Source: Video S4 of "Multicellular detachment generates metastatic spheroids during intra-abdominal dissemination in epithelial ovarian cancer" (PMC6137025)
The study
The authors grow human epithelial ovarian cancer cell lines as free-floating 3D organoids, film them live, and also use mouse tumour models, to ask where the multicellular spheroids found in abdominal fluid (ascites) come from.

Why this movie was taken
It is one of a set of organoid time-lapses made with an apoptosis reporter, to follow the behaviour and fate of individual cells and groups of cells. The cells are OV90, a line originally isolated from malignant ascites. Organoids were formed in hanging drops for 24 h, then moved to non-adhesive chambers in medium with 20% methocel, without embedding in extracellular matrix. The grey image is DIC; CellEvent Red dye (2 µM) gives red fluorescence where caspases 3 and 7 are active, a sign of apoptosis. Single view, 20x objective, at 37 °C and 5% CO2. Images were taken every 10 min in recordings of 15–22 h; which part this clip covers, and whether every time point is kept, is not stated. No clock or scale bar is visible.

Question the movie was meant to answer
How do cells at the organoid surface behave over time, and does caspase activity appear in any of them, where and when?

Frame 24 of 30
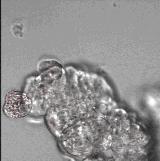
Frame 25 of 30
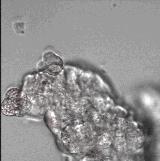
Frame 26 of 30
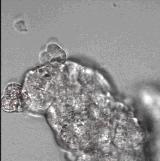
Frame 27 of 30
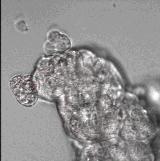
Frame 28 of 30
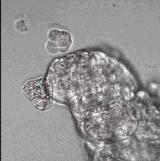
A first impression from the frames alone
A compact, probably multicellular cluster leaves the organoid without visible caspase 3/7 signal. Seen: a lobed body rises from the lobe edge at frames 24-26 and lags behind the organoid at 27. A strip of medium lies beneath it at 28 and widens through 30, while its 2-4 rounded lobes stay packed. Its tint is no stronger than the organoid's. Inference: adhesion within the cluster outlasts its link to the organoid, so a small spheroid can be released already assembled instead of forming from shed single cells. The background asks where ascites spheroids come from, so this is the most relevant event, though the study's authors may already have recognised it.

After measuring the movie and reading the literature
Small cancer cell cluster detaches without clear apoptosis signal
In one filmed event, a small lobed clump of ovarian cancer cells leaves a floating organoid as a unit, with no apoptosis signal on average above that of its parent; this is the event the authors filmed, titled and published, although the clump looked like a single rounded body earlier on.

The tests that would settle this event, a nuclear or membrane label, a z-stack and raw fluorescence, cannot be run on this file. What follows concerns one cluster in one movie.

A small lobed body of OV90 cells leaves the organoid. It overlaps the edge at frames 24-26, touches it at 27 and lies off it afterwards. Debris stays nearly still at 26-30 while the organoid shifts by roughly 7-13 pixels per frame, so part of the separation is the organoid moving away. A clearly empty band of medium is measurable only at frame 30; at 28-29 optical fringes fill the gap. The lobes stay packed.

There is no strong caspase signal. The cluster's mean red excess is below the organoid's in 5 of 5 frames, while a second body on the left is redder in all of them. Two results qualify this: small changes of the outline bring the cluster level with the organoid at frames 28 and 30, and its upper-right quadrant exceeds the organoid mean in those two frames (3.4 against 2.5), though not the organoid's brightest pixels. The dying cells of S3 and S5 reach maxima of 134-186. Weak activity in one cell is not excluded.

The timing needs correcting. Focus jumps at 11 and 24. A rounded protrusion is present from the first frames, is defocused at 17-23, and is lobed after refocusing. Its single outline at 11-15 is only somewhat smaller than the later cluster. It may be compacted cells, or one cell that later divided; the movie cannot decide. So release as an assembled unit is seen, while its origin and the adhesion mechanism are untested.

The main point is not new. The supplement titles this file collective detachment. Fig. 3a appears to show the same event rotated by 180 degrees, with 260 and 280 min fitting frames 27 and 29, and follows it to 690 min, where one cell looks faintly redder. The paper counts 49% group events among 85 OV90 detachments, reports 63% of OV90 clusters alive against 11% of single cells, and argues by lineage tracing that ascites spheroids mainly come from collective detachment. Groups separate in 2 of 5 other movies, S1 and S6; Fig. S2 shows an OVCAR3 pair. PMC9977464 models the process with the same line. Only a speculative clonal origin is left.

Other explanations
1. One rounded extruding cell (frames 10-16) divides into about 3 cells while attached, a clonal cluster: about 10%. For: one smooth outline in 5 frames, then lobes, with a modest rise in projected area. Against: about 3 lobes within roughly 80-90 min needs two quick divisions or a multipolar one; no division is seen because 17-23 are defocused; internal arcs at 8-11 may already be two or more cells.
2. A single blebbing or apoptotic cell: about 5%. Against: lobes are large and persist, also in the 690 min panel; no strong tint. No nuclear label.
3. Other arrangement, for example a separate cluster drifting in while defocused: about 5%. A blurred cap at the site through 17-23 speaks against it.
Not exclusive of the main explanation: weak caspase signal in one lobe; a thin tether out of plane (the paper reports stalks); passive help from the organoid moving away.

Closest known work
PMC6137025 (opened, the source): same event, same reading, with counts; nothing in the main claim is left as new. PMC9977464 (opened, passages): collective detachment model with OV90, OVCAR3 and OVCAR8; viable spheroids, lower caspase in collectively detached than in aggregated ones; populations rather than one filmed event. PMC7140084 (abstract only): spontaneous multicellular structures of serous ovarian cancer cells. PMC3507299 (tried, not in the open collection, not read): cited by PMC9977464 for collective detachment. What is left: only the untested question whether this cluster began as one cell.

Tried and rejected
Texture segmentation merged the body with the organoid until frame 30, so sizes are hand-fitted ellipses. Rounded-body tint exceeded the organoid's at 11-13 (3.8-4.2 against 1.4) and 14 (2.1 against 1.5), then fell to 0.6 at 15; not taken as caspase activity because it is weak, block-compressed and transient, but it is unexplained. The left body's sudden redness at 24 coincides with refocusing, so its onset is unreliable. Searches for clusters born by division during detachment found no direct match.

